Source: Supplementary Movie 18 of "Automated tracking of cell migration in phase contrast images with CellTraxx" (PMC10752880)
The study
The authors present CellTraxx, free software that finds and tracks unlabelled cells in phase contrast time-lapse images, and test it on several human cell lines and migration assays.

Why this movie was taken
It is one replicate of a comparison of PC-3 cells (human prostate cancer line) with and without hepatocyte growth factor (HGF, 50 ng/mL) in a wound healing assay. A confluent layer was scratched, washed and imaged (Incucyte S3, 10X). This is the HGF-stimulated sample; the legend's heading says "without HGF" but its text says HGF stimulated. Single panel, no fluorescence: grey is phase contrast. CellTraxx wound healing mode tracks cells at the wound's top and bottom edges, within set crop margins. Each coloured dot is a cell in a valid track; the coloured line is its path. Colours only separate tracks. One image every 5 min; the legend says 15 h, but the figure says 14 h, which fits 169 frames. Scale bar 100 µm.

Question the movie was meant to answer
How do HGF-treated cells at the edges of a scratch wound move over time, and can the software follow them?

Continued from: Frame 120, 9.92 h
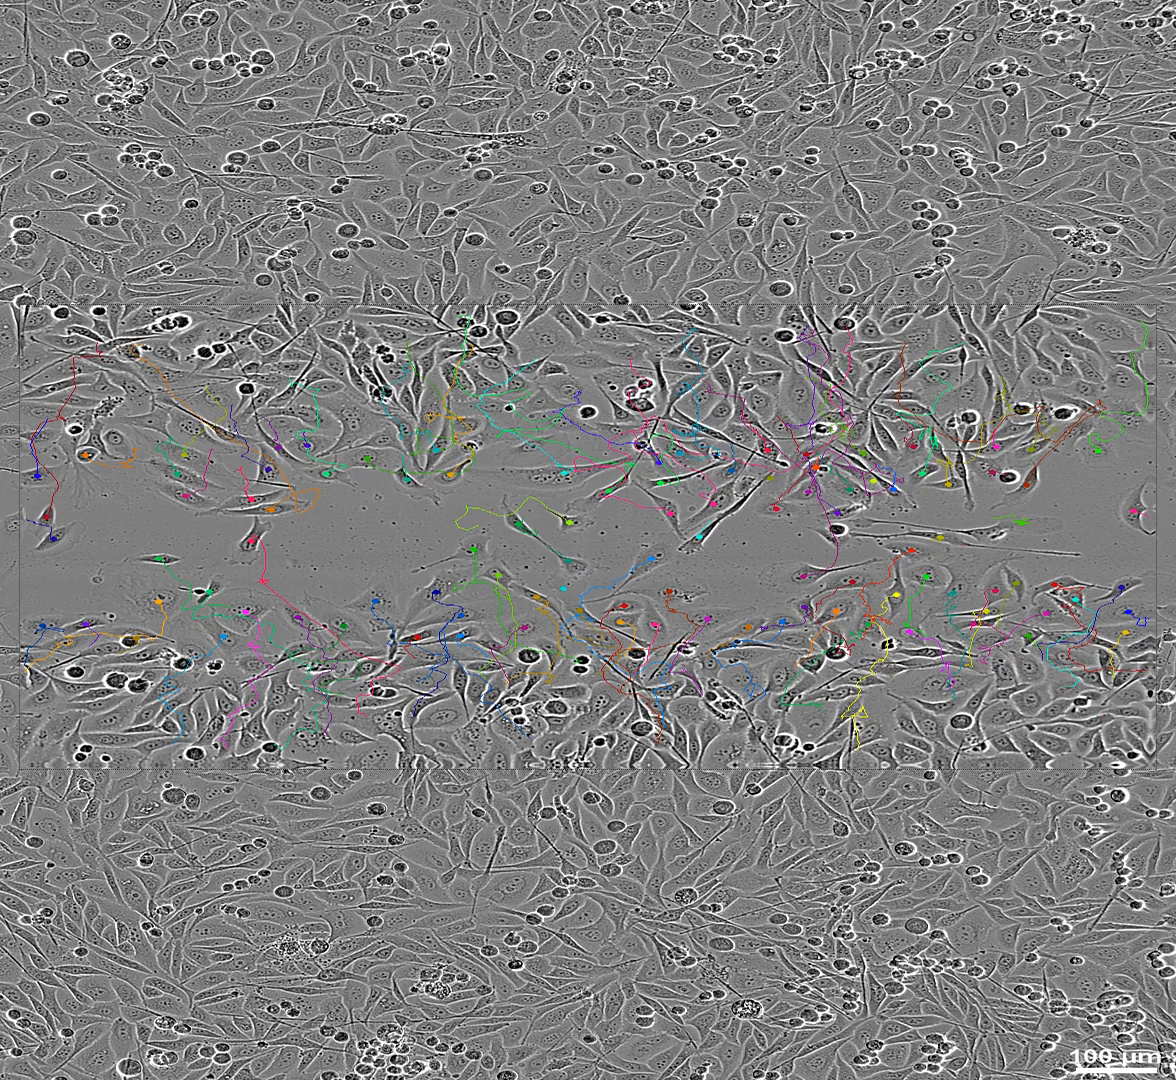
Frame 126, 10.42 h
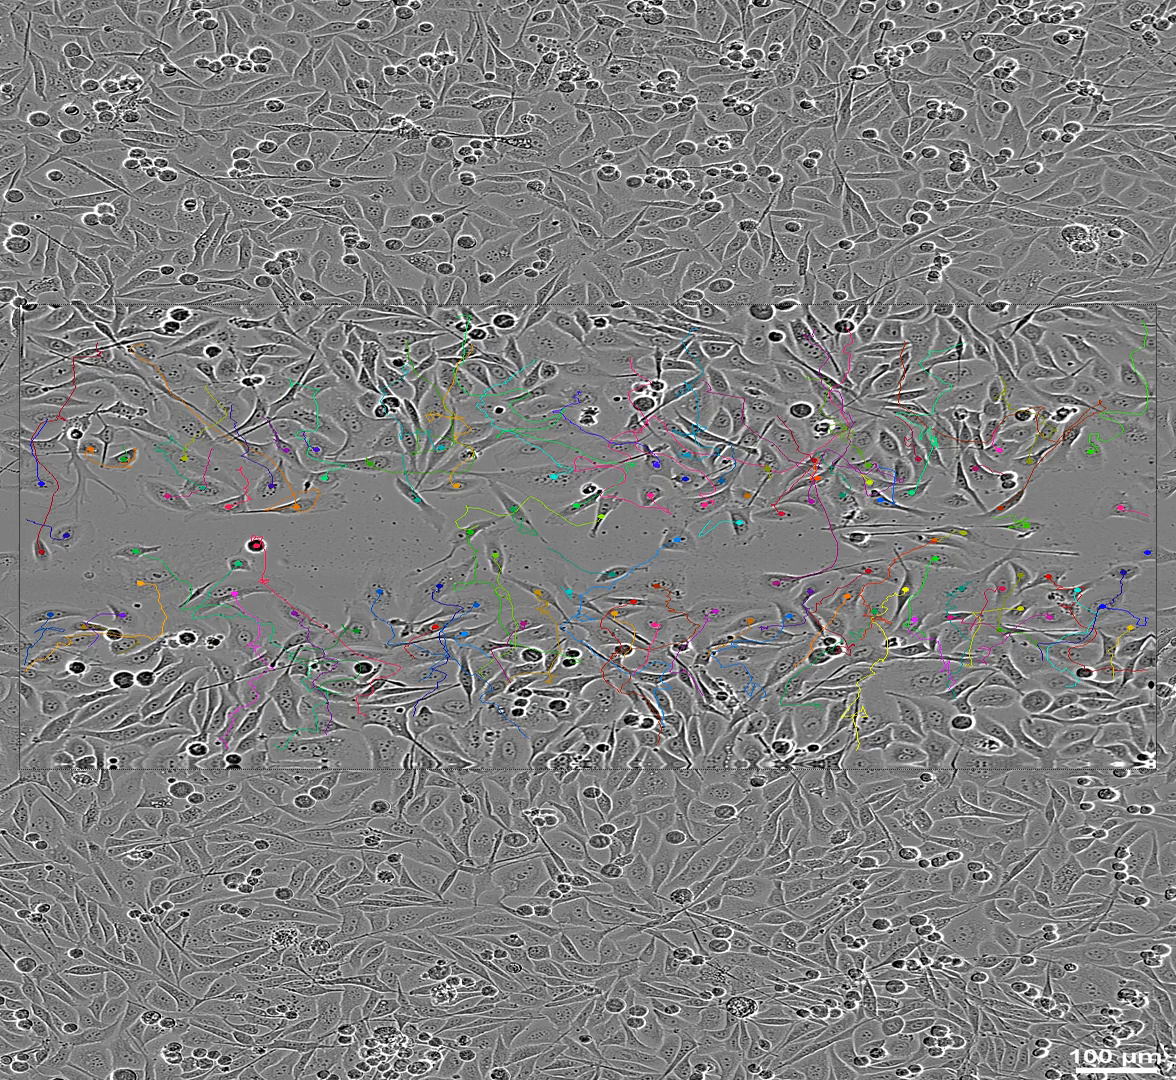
Shape cycling, rather than steady forward crawling, still governs the free cells. A cell that crawled out from the lower front narrows, then becomes a phase-bright sphere between 10.25 and 10.33 h, perhaps entering mitosis. Another, inside the upper sheet, contracts to a teardrop and then to a compact body at nearly the same time. The two daughters in the gap draw farther apart and lose their thin bridge by about 10.4-10.5 h, probably by abscission, roughly an hour after they became separate bodies.

Near the gap's most crowded part, a long spindle-shaped cell from the upper front shortens abruptly to a compact teardrop around 10.17 h. Its leading tip falls back instead of its body catching up, so its front adhesions probably failed under myosin tension. Another upper cell loses its long tail between 10.33 and 10.42 h; the recoil apparently carries along a loosely attached round cell, which ends at its rear. The 240 µm stretched cell instead keeps its thin extension anchored, and its body shifts about 30 µm back toward it, so its direction is reversing.

Other cells do advance: one from the lower side moves about 30-35 µm to lie among detached upper cells, and another, from the upper side, goes a similar distance elsewhere. The gap is now nearly bridged locally by individuals, not by merging sheets.

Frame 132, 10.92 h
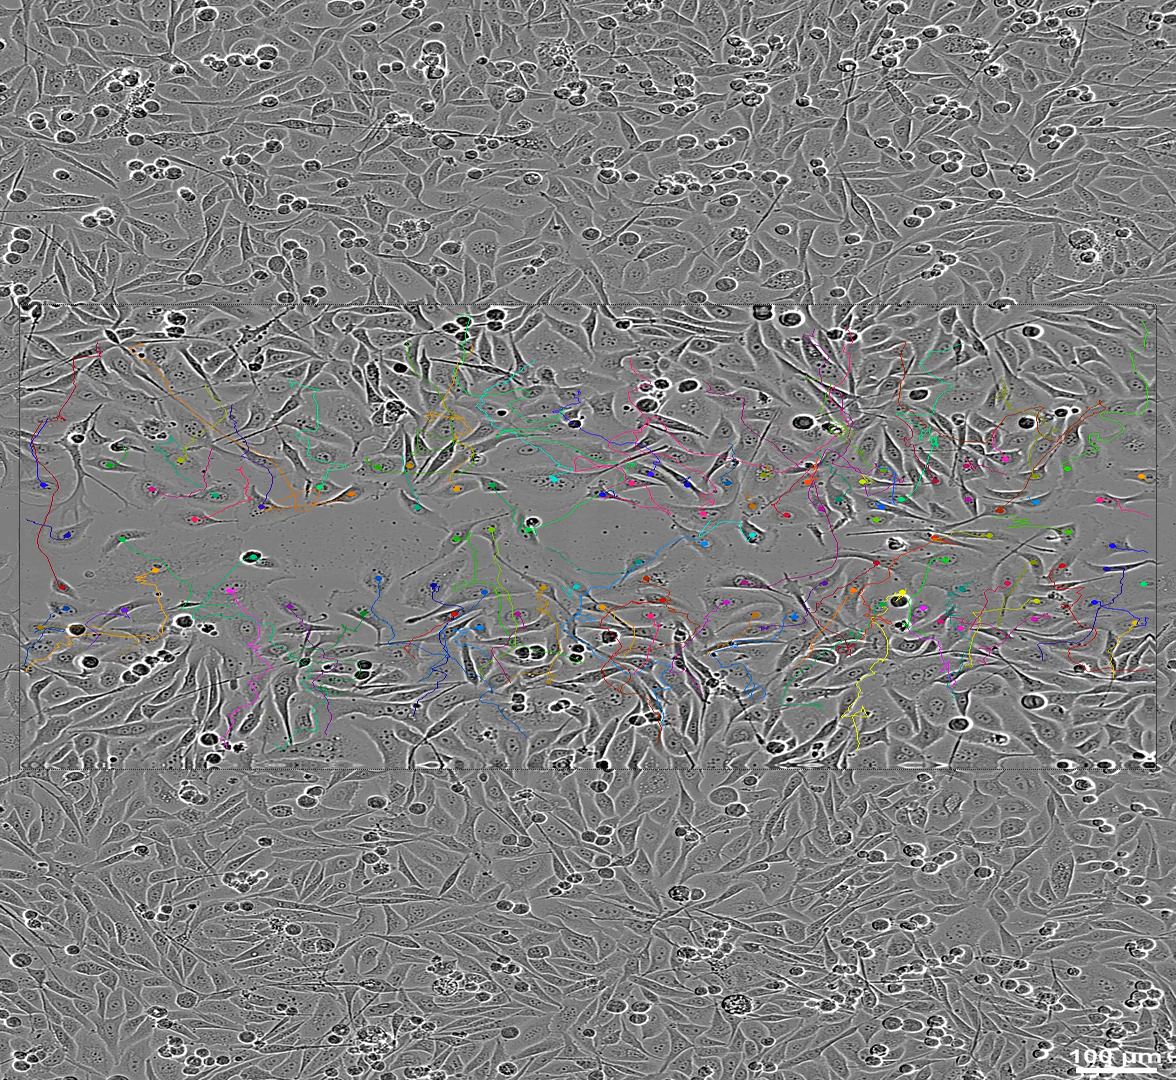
Mitosis is again taking cells out of migration, while one migrant finishes its crossing. The sphere that crawled out from the lower front stays round until about 10.83 h, then becomes oval by 10.92 h. This could be anaphase elongation, since it falls near the roughly 45 min interval of earlier divisions, but two daughters are not yet clear. Behind the lower margin, two other spheres become touching pairs, probably by division, and another cell there rounds up at about 10.5 h. The compact teardrop in the upper sheet instead lengthens again by about 10.7 h without clear daughters, favouring reversible contraction.

At one end of the wound, a free cell that came down from the upper side crawls about 50 µm to the lower edge cells. Another glides about 55-60 µm along the upper front, drawing its tail along. In mid-gap, a cell that recently lost its tail shortens and crawls about 55 µm, carrying the loosely attached round cell on its rear. The long-stretched cell's thin extension at last begins to pull in after 10.75 h, by about 30 µm, more than two hours after it formed, fitting long-lived rear adhesions. A spindle from the upper side also contracts to a compact, phase-bright body. A neighbouring lower cell advances 25-30 µm, trailing a long tail.

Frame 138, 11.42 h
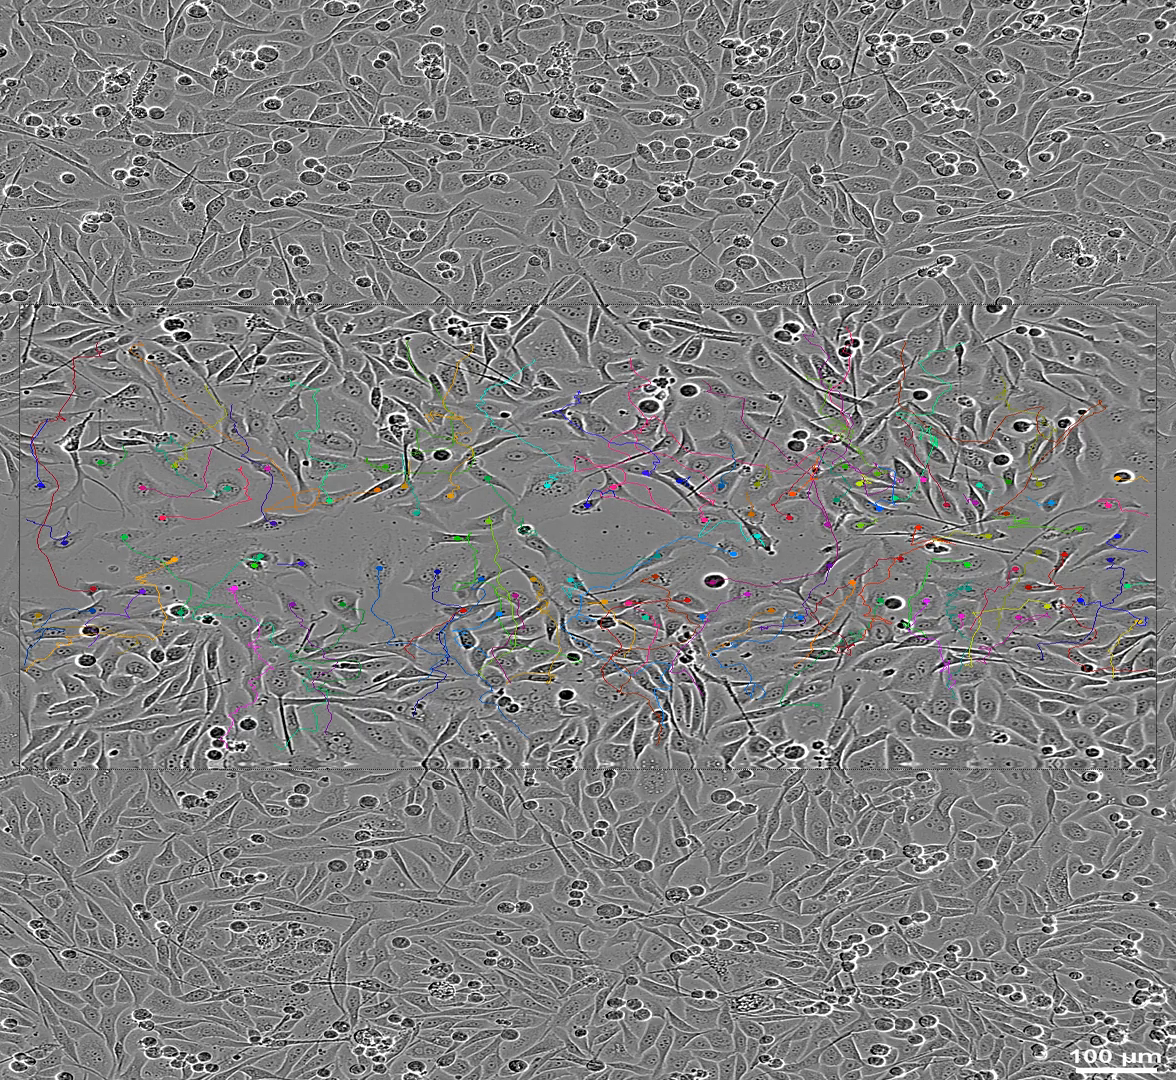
Mitotic rounding and crawling keep exchanging cells between the migrating and dividing pools. The oval cell that left the lower front becomes a touching pair at about 11.00 h and starts flattening by 11.42 h, so its elongation was very probably anaphase, about 40 min after rounding. A sphere in the upper sheet also becomes a pair by about 11.17 h. Meanwhile, a spread cell from the lower side rounds into a phase-bright sphere between 11.08 and 11.17 h, and at least two upper-front cells round up by then. Mitotic entry is plausible, but their fate is still open.

In mid-gap, the cell that had carried a round cell on its rear stretches toward the lower side, with the round cell now behind it and undivided. The upper-side spindle that had contracted re-elongates, reaching toward the lower edge by 11.33 h, then shortens by 11.42 h, so its reach was not secured by lasting front adhesions. The long-stretched cell's extension finishes retracting, by about 80 µm since 10.75 h, so its rear lets go only after its body has moved back toward it. The cell that completed its crossing turns and moves about 35 µm along the lower edge cells, probably because contact redirects its protrusion. The margins gain little.

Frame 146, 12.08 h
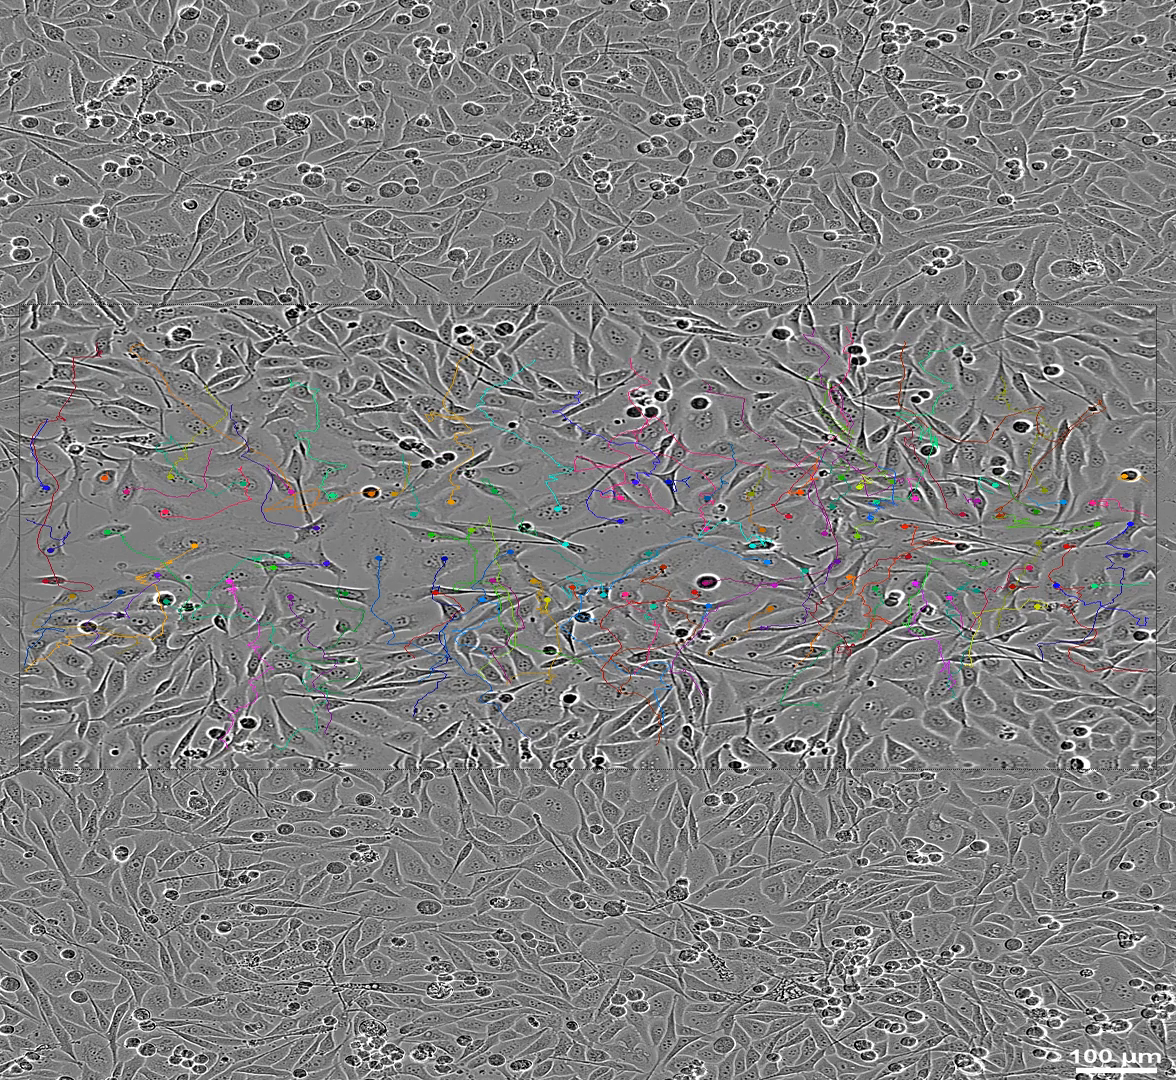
Mitosis continues to interrupt crawling while the remaining space shrinks by individual spreading. A sphere among the lower-side cells becomes a touching pair between 11.83 and 12.00 h, and a round cell in the upper front also appears paired by 12.00 h, so both are probably divisions. Near the mid-gap, another sphere gives way to a short chain of round bodies, probably including new daughters. One larger sphere on the lower side stays undivided, so delayed mitosis or weak adhesion remains possible. A free cell from the upper side loses its elongated shape between about 11.50 and 11.67 h and stays round, as does another upper-front cell from about 11.50 h; their fate is open.

In mid-gap, flat cells spread into open substrate, and an upper-side cell crawls roughly 40 µm toward the lower cells. A neighbour re-extends, then becomes irregular and phase-bright by 12.08 h, suggesting repeated adhesion failure. Nearer one end, an upper cell almost meets lower cells, but a substantial cell-free area remains there.

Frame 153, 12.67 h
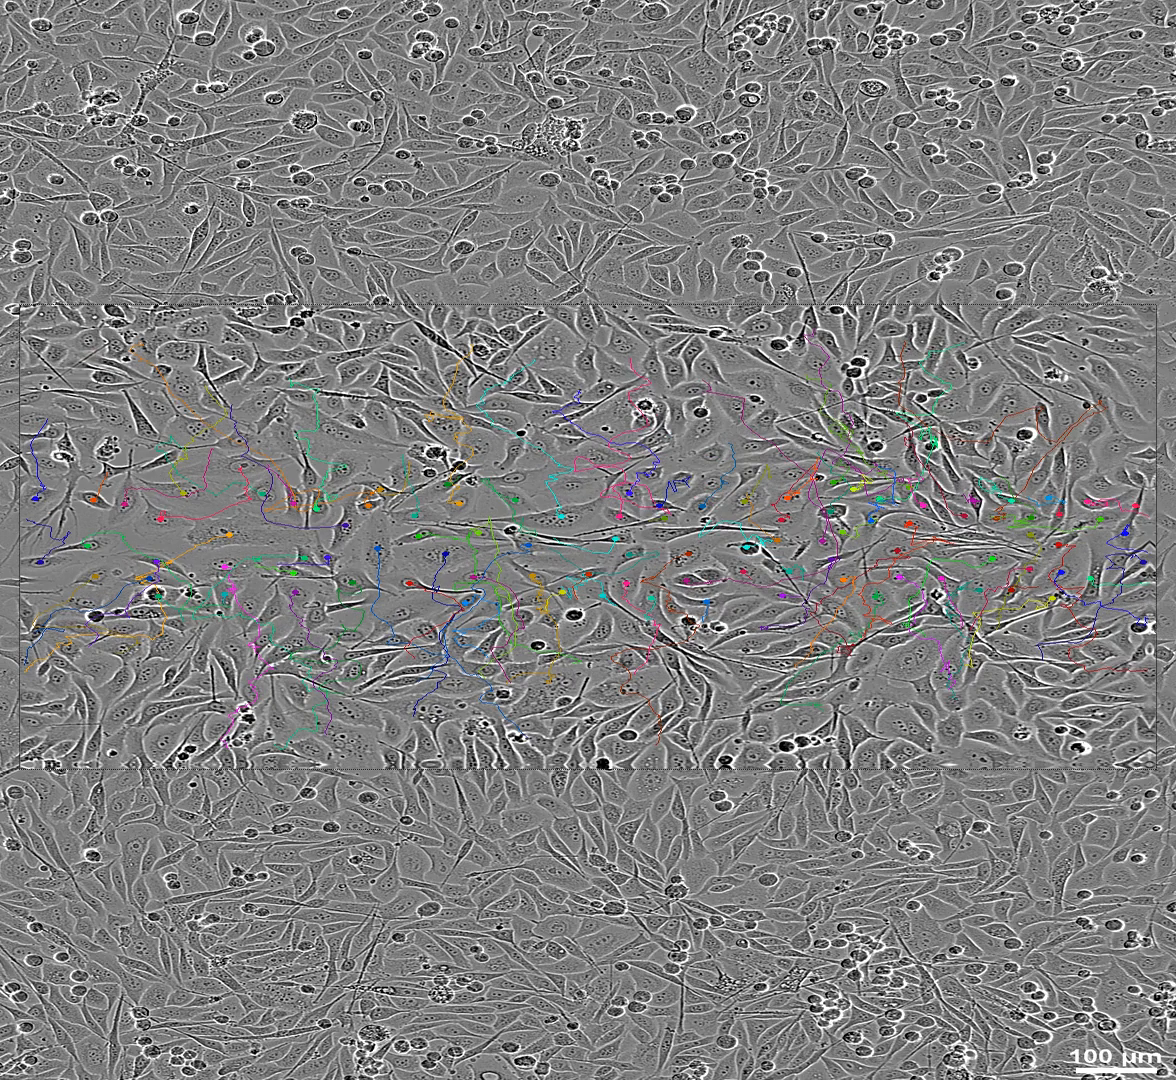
The remaining gap is being filled by flattened migrants and new daughters while the sheets still do not meet as coherent fronts. The large sphere among the lower-side cells finally divides: it becomes two-lobed by 12.25 h, forms a clear pair by 12.33 h and begins to flatten by 12.67 h. This settles the earlier doubt about it in favour of slow mitosis. The free cell from the upper side that had stayed round since about 11.6 h widens into what are probably two daughters after 12.50 h, so mitosis also explains its long pause.

In mid-gap, the irregular, phase-bright cell draws into a sphere by about 12.33 h and stays round. My earlier reading of adhesion failure now competes with mitotic entry, in which focal adhesions are normally dismantled.

Near one end, where most open substrate remains, a broad cell shifts about 40 µm along the wound rather than across it. Another mid-gap cell extends a long process parallel to the margins, probably because crowding on both sides leaves that axis freest for protrusion.

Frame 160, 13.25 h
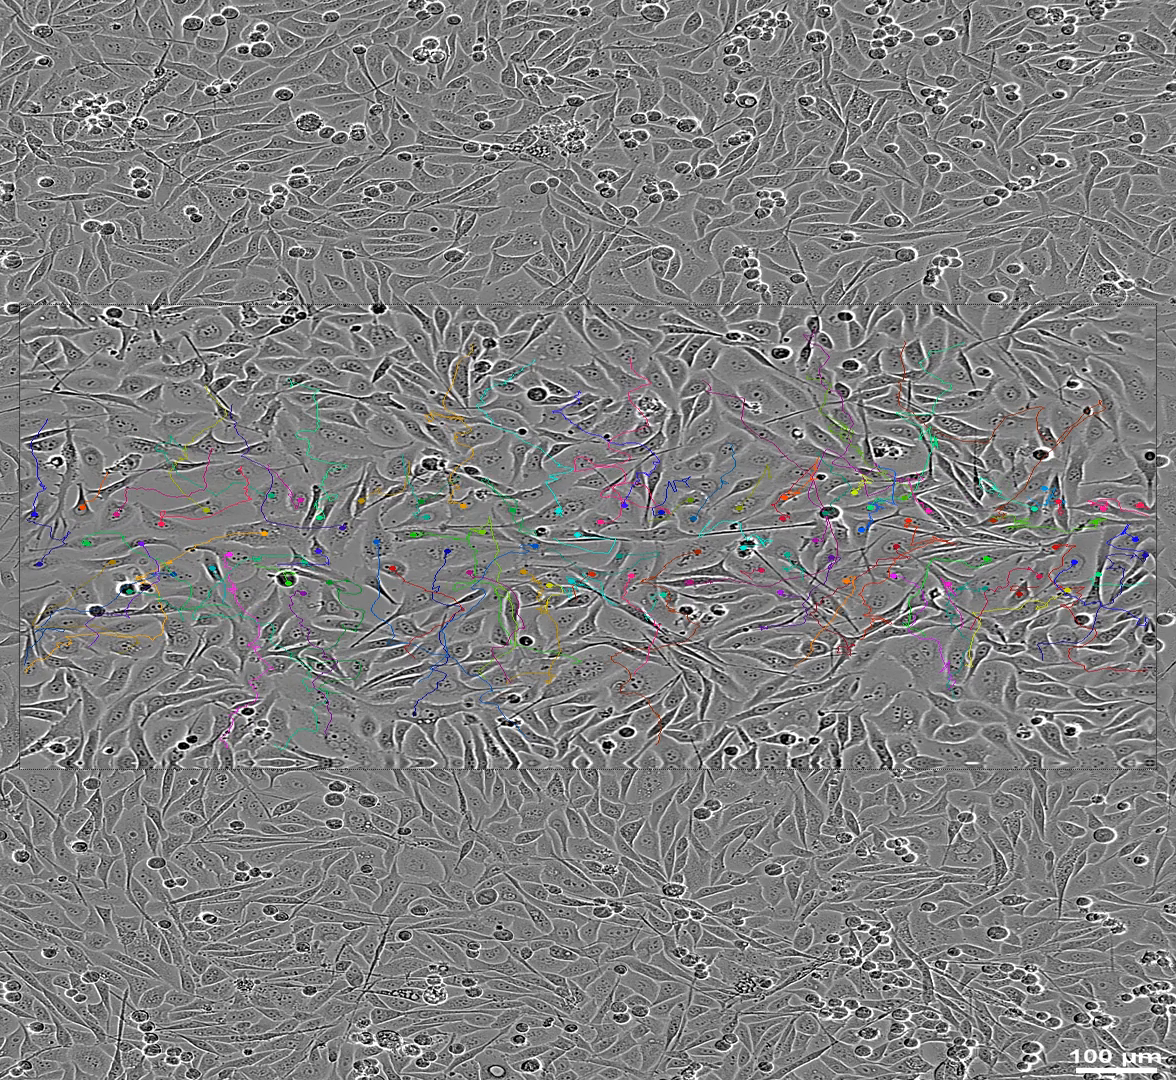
Division has overtaken crawling as the clearest activity in the almost closed gap. The mid-gap sphere that had first looked like a cell losing adhesion stays single until about 13.08 h, becomes two-lobed by 13.17 h and shows two adjoining bodies by 13.25 h. Mitosis is therefore now the best explanation. It comes about 50 min after rounding, close to the earlier divisions, and the shape changes before it may have been adhesion disassembly at mitotic entry.

Other cells seem to follow. A round cell in the upper front becomes a cluster of phase-bright lobes, probably blebbing daughters, though cell death could look similar. A flat migrant on the lower side rounds up by about 13.17 h, while another mid-gap cell becomes spherical early in the interval and stays undivided.

Most flat cells shift only slightly, probably because neighbours now limit protrusion on several sides. Near one end, cells stay sparse and bare substrate persists, so closure remains uneven even though the two populations intermingle elsewhere.

